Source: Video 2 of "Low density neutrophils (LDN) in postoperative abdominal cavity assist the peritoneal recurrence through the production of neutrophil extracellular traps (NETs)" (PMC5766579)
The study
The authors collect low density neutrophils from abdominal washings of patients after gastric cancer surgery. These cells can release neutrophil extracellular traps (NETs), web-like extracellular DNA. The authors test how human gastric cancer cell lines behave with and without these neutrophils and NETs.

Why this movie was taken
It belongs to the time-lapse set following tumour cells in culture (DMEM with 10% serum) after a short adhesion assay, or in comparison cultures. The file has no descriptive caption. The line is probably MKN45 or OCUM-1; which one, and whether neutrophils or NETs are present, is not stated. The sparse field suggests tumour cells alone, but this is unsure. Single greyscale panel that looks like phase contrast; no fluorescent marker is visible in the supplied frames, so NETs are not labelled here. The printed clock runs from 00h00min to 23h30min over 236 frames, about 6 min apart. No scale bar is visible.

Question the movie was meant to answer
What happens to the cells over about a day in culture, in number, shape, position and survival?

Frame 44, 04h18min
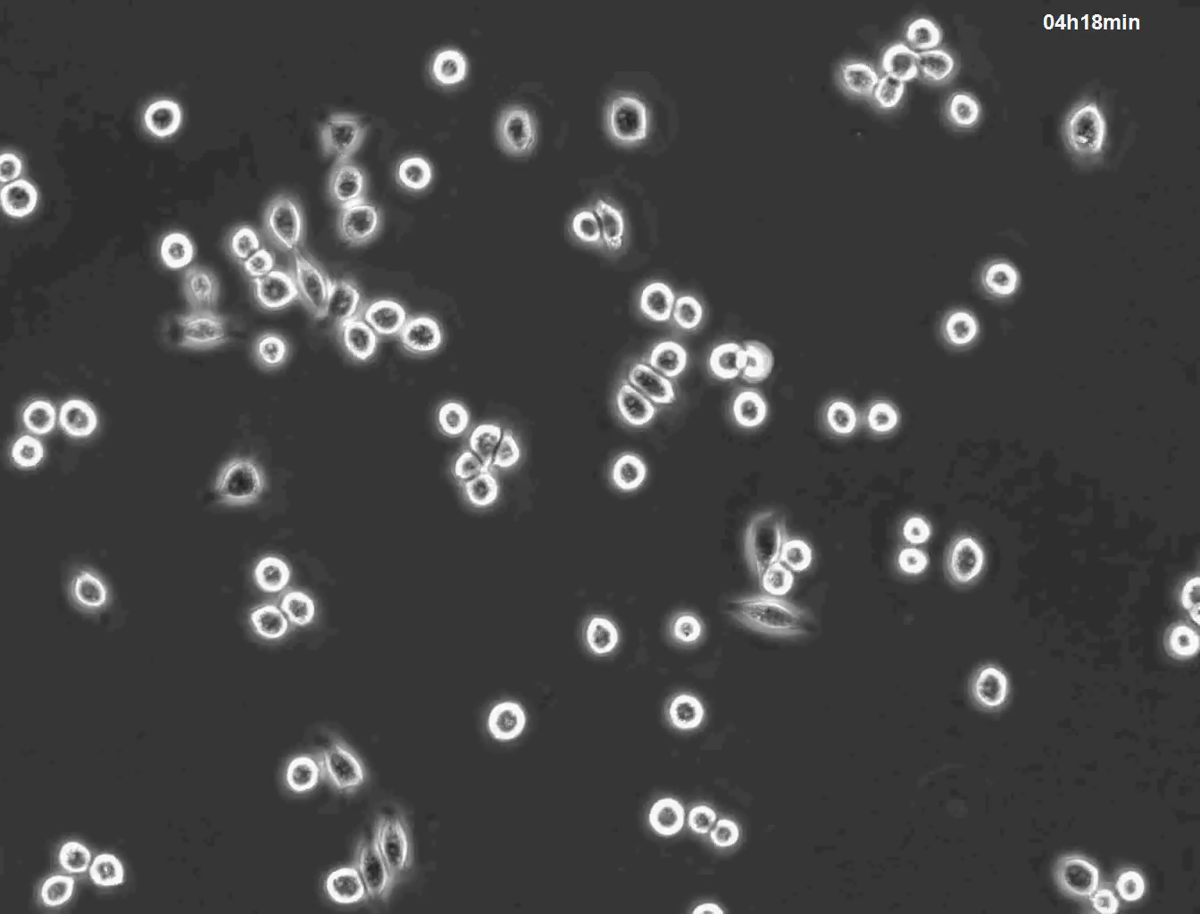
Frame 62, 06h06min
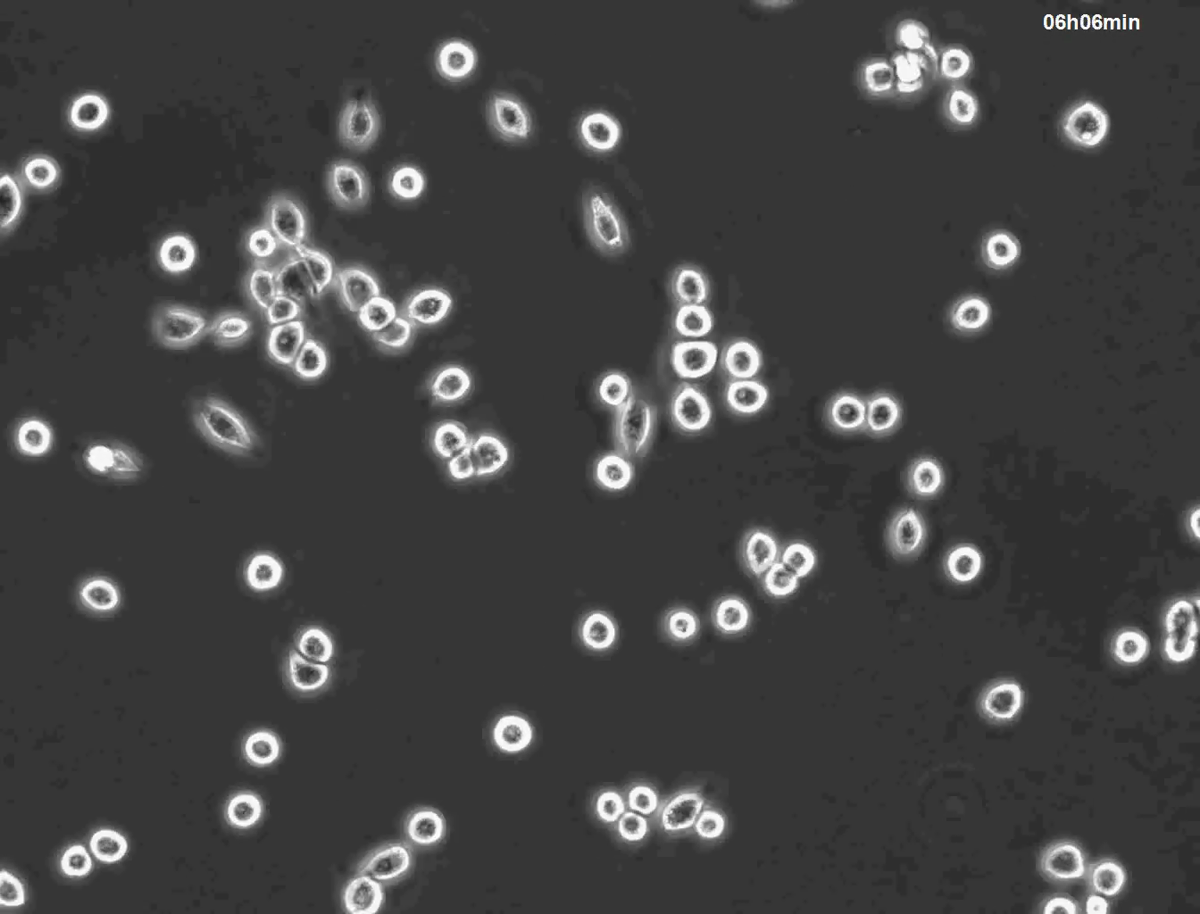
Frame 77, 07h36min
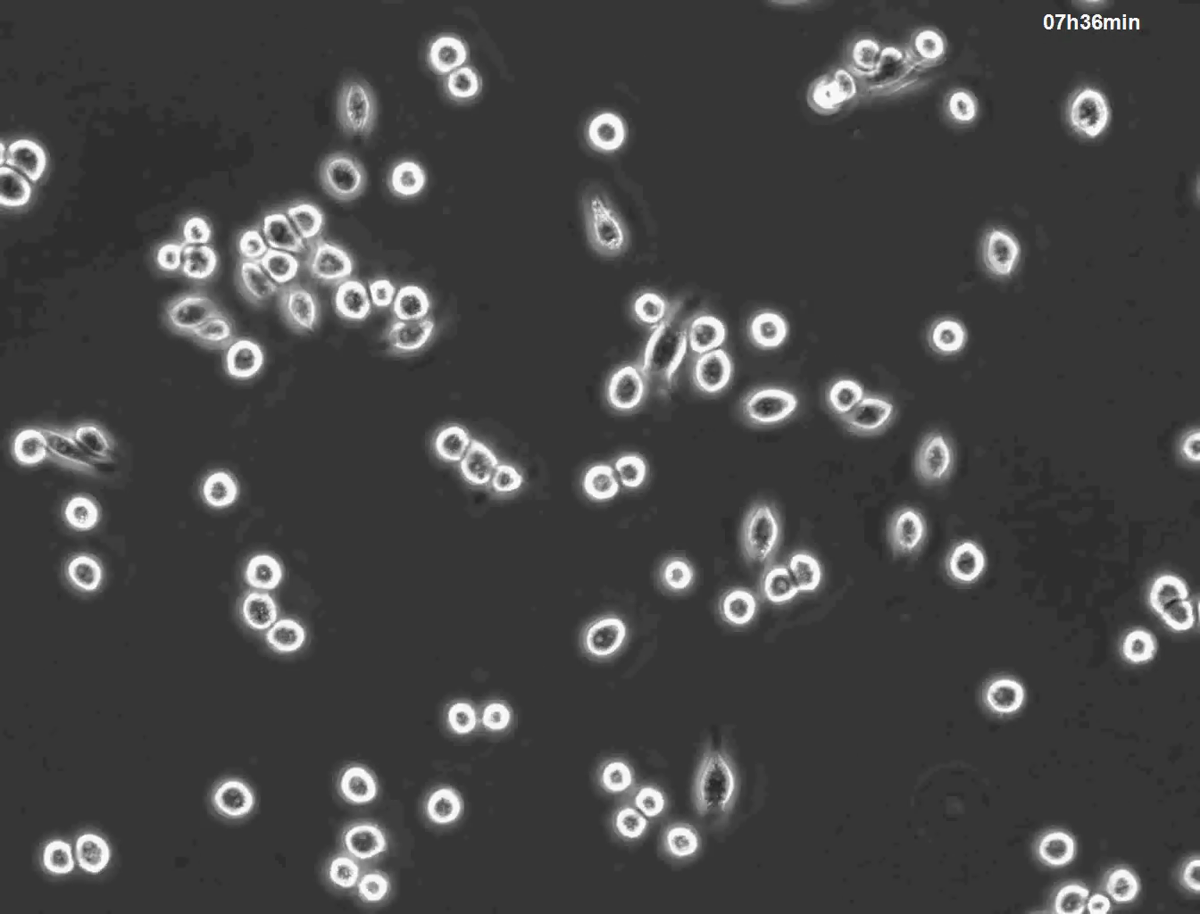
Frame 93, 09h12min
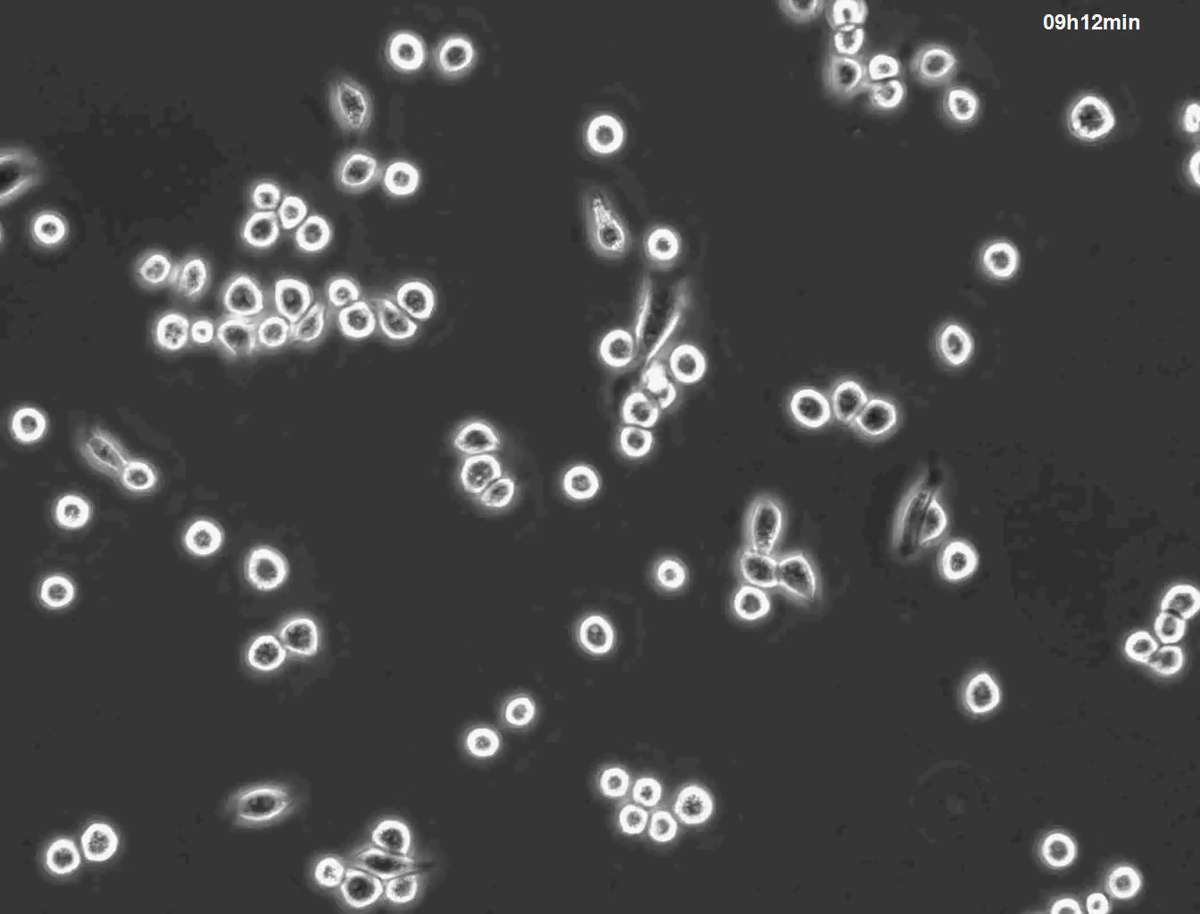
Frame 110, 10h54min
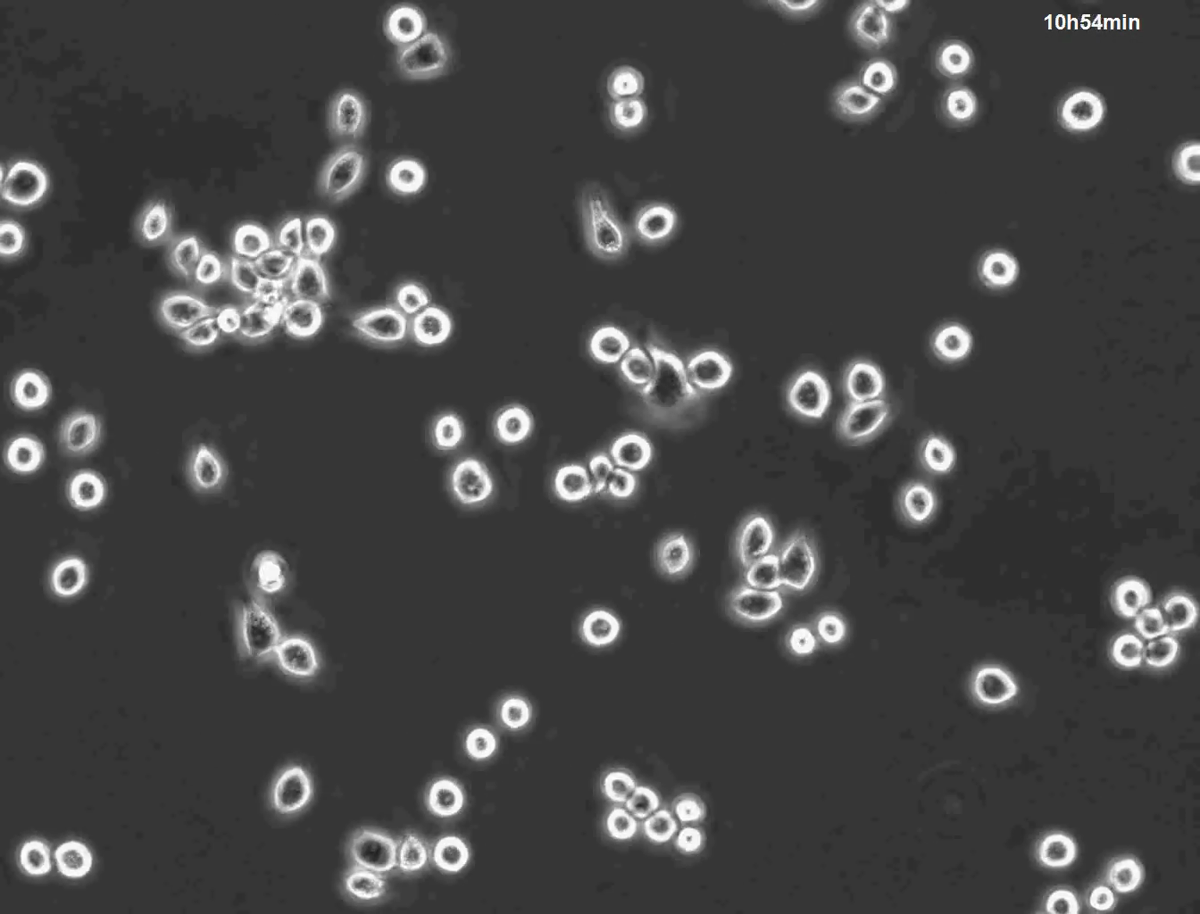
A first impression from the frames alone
A lone round cell appears to keep its place for about 16 hours without spreading, then divides. In every overview sheet from about 03h18 a lone sphere occupies nearly the same place, shifting less than about one cell diameter, and never appears as a spindle. A bar crosses it at 19h00 and it cleaves at about 19h54. Established: normal adherent cells generally need spreading or adhesion to pass G1. Inference: most of an interphase may pass here without flattening. The fixed position also argues that this round cell is anchored rather than drifting, which refines the notes' reading of round cells as weakly held. Sheets are about 40 min apart, so brief spreading or a swap with a similar cell is not excluded.

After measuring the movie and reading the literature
A cancer cell stays round, then divides
One isolated stomach cancer cell stayed rounded for more than 19 hours, wobbling within about one cell width of the same spot, and then divided into two round daughters, which is an ordinary result for loosely attached cancer cells.

What is missing comes first. No marker shows cell-cycle phase and nothing images the cell's contact with the plate, so two parts of the first reader's inference, passing G1 without spreading and being anchored, cannot be tested directly here.

The observation itself holds. The cell was tracked in every frame. From frame 34 to 199 no other object came nearer than 58 px, while its largest step was 15 px, so it was not exchanged. The track extends back to about frame 6, giving at least 19 hours. It shows short blunt ovals but never a spindle, and the same measures do find flat cells. It enlarges from about 39 to 44 px across and cleaves between frames 199 and 200 into two round bodies. The bar reported at 19h00 is not convincing. It is not still: it wobbles across about one diameter, with displacement levelling off after 48 minutes.

Counting changes how far this can be taken. There are 12 long lone runs in this movie, and 8 end in division. Most of those 8 take an oval, pointed or flat shape at some time; the target is the roundest of them. Confinement beyond a free walk is found in 3 of 12: the target and the two members of one pair. Nine do not show it, and the target was chosen because it stayed put. So restraint is supported for this cell only, and an attachment remains an inference.

Does interphase pass without flattening? For this cell, at least 19 hours of it did; its birth was not filmed. In Video 1 one cell was followed at every frame from birth (135) to division (316), 18.1 hours, and stayed round. It touched its sister for much of that time, in a dish with neutrophils, so contact could substitute for spreading. In Video 3 a lone round cell stayed near its place with no division seen.

None of this is surprising. The same group described MKN45 as small bright cells that stay near their starting point (PMC4854412), and cycling without spreading is established in other cells (PMC3535415). The source paper says only that tumour cells proliferate with or without NETs; Figs 3 and 4 and Supplement Fig. 3 show round cells without time courses. What is left is a clean single-cell example. My searches covered titles and abstracts of open papers only. A FUCCI reporter with contact imaging would decide whether G1 passes at a small contact.

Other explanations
1. Replacement by a similar cell: about 1%; continuous isolated track. 2. True spreading missed: about 3%; no spindle in any frame. 3. Already past the G1 adhesion checkpoint when filming began, so mainly S/G2 seen: about 20%; birth not filmed. The 18.1 h interval of one Video 1 cell makes 19 h round close to a whole cycle, but that is one cell in another dish. 4. Not tethered, merely resting in still medium or in a dish irregularity: about 35-40%; 9 of 12 lone runs are compatible with free walks of their own step size, and the coating of this dish is not stated. 5. Long mitotic arrest: under 3%; outline and texture change, it enlarges and divides.

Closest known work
Nearest: PMC4854412 (opened), same senior author: MKN45 alone for 48 h are 'small bright cells' that mostly 'moved around in small areas close to their initial position' (circles under 100 um). Same: bright small cells held near one place. What is left: one cell followed from round interphase to round division with shape measured. PMC3535415 (opened): cycling N2A and CHO cells complete the cycle without spreading, stress fibres or focal adhesions; same principle, actin drugs, other cells. PMC3741384 (opened): cells with a suppressed G1 checkpoint cycle in suspension but stall before abscission; here two bodies form, abscission itself not resolved. PMC9164087 (opened): laminin raises MKN45 growth without changing cell area. PMC6207784 (opened): MKN45 adhesion low on HA layers, clustered. PMC12911202 (not opened; search opening only): anchorage-independent growth of single pancreatic cancer cells.

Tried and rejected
Identity swap. Stage drift or shared fluid motion. Missed spindle phase. Metaphase bar at 19h00 (not clear). Confinement as a general property of round cells: tested and failed in 9 of 12 lone runs. Upper-right pair as birth-to-division proof: birth not in view, and brief flattening. My first reading of the Video 1 division at frames 332-336 (about 20 h) was a miscount of the sheet; the every-frame sheet gives frame 316, 18.1 h. Automatic links through crowds and past divisions were not used for lineages.

